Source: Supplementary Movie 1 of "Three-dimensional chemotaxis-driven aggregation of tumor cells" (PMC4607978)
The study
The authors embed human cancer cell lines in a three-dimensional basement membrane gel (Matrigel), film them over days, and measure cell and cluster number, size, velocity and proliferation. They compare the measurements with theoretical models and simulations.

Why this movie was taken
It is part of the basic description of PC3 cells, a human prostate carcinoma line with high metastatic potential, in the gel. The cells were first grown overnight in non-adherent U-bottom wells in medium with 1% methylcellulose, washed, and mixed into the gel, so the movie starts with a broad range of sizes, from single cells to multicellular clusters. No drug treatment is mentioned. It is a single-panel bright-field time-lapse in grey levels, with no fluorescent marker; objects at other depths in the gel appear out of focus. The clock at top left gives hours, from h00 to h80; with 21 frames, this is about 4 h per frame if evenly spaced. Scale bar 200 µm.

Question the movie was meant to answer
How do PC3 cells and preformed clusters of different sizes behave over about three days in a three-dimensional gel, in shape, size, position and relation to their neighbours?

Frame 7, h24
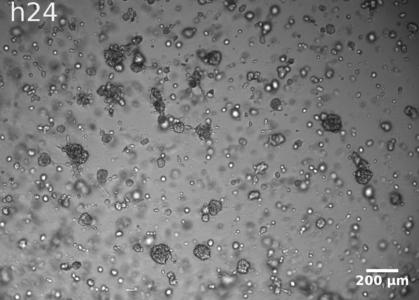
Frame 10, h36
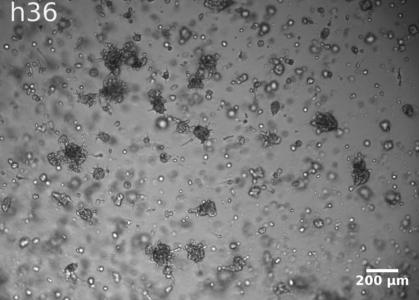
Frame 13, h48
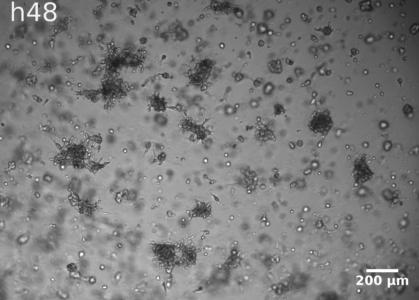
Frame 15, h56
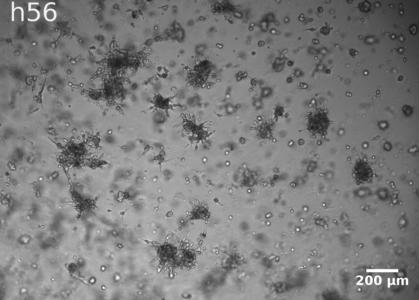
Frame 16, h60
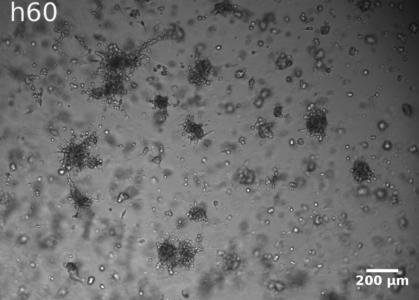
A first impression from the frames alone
Bristling starts first and ends last on the crowded side. Seen: the upper-left clusters turn ragged by about h24, while the low clusters stay round until about h32. After h60 many clusters lose their bristles, including the right-hand, upper-centre and small right-of-centre ones, but the left and upper-left assemblies still bristle at h80. A cue shared by the whole field would explain the near-synchrony but not this order. Inference: a factor that accumulates locally, or a matrix softened or conditioned locally, could set a threshold that crowded regions cross early and fall below late. A global change such as fresh medium would then reset only the sparser regions. Known: fresh medium delays or partly reverses the invasive switch of PC-3 and PC-3M spheroids (PMC2862707). Assembly size is confounded with crowding, because the two groups that stay spiky are also large. This is one field with few clusters.

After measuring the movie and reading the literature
Cancer clusters lose spikes after mid-film lighting jump
In one film of prostate cancer clusters in a gel, 8 of 9 measured clusters became less spiky within hours of an abrupt lighting change that suggests the dish was handled; clusters on the left ended spikier by one of two measures, and neither crowding nor size was shown to explain it.

What could not be tested comes first. No medium exchange is marked, the four other movies are daily mosaics, and there is one field. The order of onset rests on unblinded viewing, because neither automatic index could time it. The causes below are therefore inferences.

The first reader claimed that PC3 clusters on the crowded side bristle first and stop last. The strongest thing seen is different: a loss of bristles across the field. Thin structure at the cluster edge falls in 8 of 9 clusters between h56 and h64, against 1 of 9 in the 8 h before, while the background away from clusters stays flat. Between h56 and h60 the illumination also changes in one uneven, lasting step (125 to 107; 26% loss at upper right, 10-14% elsewhere), without stage shift or loss of focus. A medium change is a natural reading: media were replaced daily, and fresh medium partly reverts spiky PC-3 spheroids, whose switch depends on cell density (PMC2862707). But h24 and h48 show no such step, h60 is not a clean daily time, and a single coincidence cannot prove cause.

The claim about the left side holds only in part. Residual bristling falls from left to right on the ring index (rho -0.83, p 0.005; -0.78 after background subtraction), but a second index does not confirm it (rho -0.50, p 0.17), and the amount lost is unrelated to position (rho 0.40, p 0.29). Half of the upper-left assembly is smooth by h76. By eye, left, central and upper-left clusters bristle at h20-24 and most others at h28-40.

Crowding is not supported as the reason. Neither onset nor residue correlates significantly with local density, or with size. The upper-centre cluster is as crowded as the left one yet smooths early; a small central cluster, no more crowded than the low pair, starts earlier and stays spiky. The low pair is as large as the left cluster yet smooths. Ongoing fusion and bridging on the left is a fair alternative, but the low pair, bridged too, speaks against it.

The source paper reports protrusion, fusion and rounding, and Fig. 1A shows this movie at three times; Figs 2-4 and SI Fig. 2 do not treat the timing of bristles. The nearest published result is PMC2862707. What is left as new is modest: a loss in 8 of 9 clusters around an unmarked light step. Equal spheroids at graded spacing, with a timed medium exchange, would settle it.

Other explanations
Shares below are for the left-right residue, if real. 1) Local crowding or conditioning (first reader), about 20%. For: right side is least dense and nearly smooth. Against: UC is as dense as L yet smooths early; C2 is no denser than the low pair yet is spiky earlier and longer; 0 of 2 density tests significant; amount lost is unrelated to x. 2) Size, about 20%. For: UL is largest; largest Movie 2 clusters are spikiest. Against: C2 (310 px) stays spiky, the low pair (859 px) smooths while L (839 px) does not; 0 of 2 size tests significant. 3) Fusion or bridging, about 35%. For: L draws in a lower cluster; UL, C1 and C2 form a chain at h72-80. Against: the low pair has strands too and is mostly smooth. Not measured. 4) Measurement or other (depth, place in the well), about 25%: the second index does not confirm the gradient (p 0.17). For the smoothing itself: normal rounding after fusion, as the paper describes, fits the low pair but not R1 and R2, which smooth without an obvious fusion; focus or display change is unlikely because background and sharpness hold.

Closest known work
Nearest: PMC2862707 (opened by keyword). Same: PC-3 in Matrigel, spiky switch, density-dependent onset, delay and partial reversal by fresh medium. Differs: days 10-13, not about 24 h; no within-field order in the passages read. Left as new: only the loss in 8 of 9 preformed clusters within 8 h around an unmarked light step, and a measure-dependent left-right residue. PMC6135685 (opened by keyword): local tumour cell density in 3D collagen raises MMP expression through IL-6/IL-8; a possible mechanism, not this read-out. PMC4607978 (source, opened): protrusion, aggregation, rounding. PMC2364090, PMC13768457, PMC11665421: search listings only, not opened.

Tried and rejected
Solidity and opening-based roughness: dominated by fusion and neighbouring cells. Tangential index: falls in 9 of 9 clusters but does not confirm the gradient in x. Onset by either index: failed, so onset rests on unblinded viewing. Background control for the h60 fall: passed. Defocus and stage jump: rejected. UL1/UL2 and Low1/Low2 merge and were counted once; R2 is under-segmented after h72 and LC merges with the low pair. Blob density is a projection that includes debris. Drop against x and density and size tests: none significant.

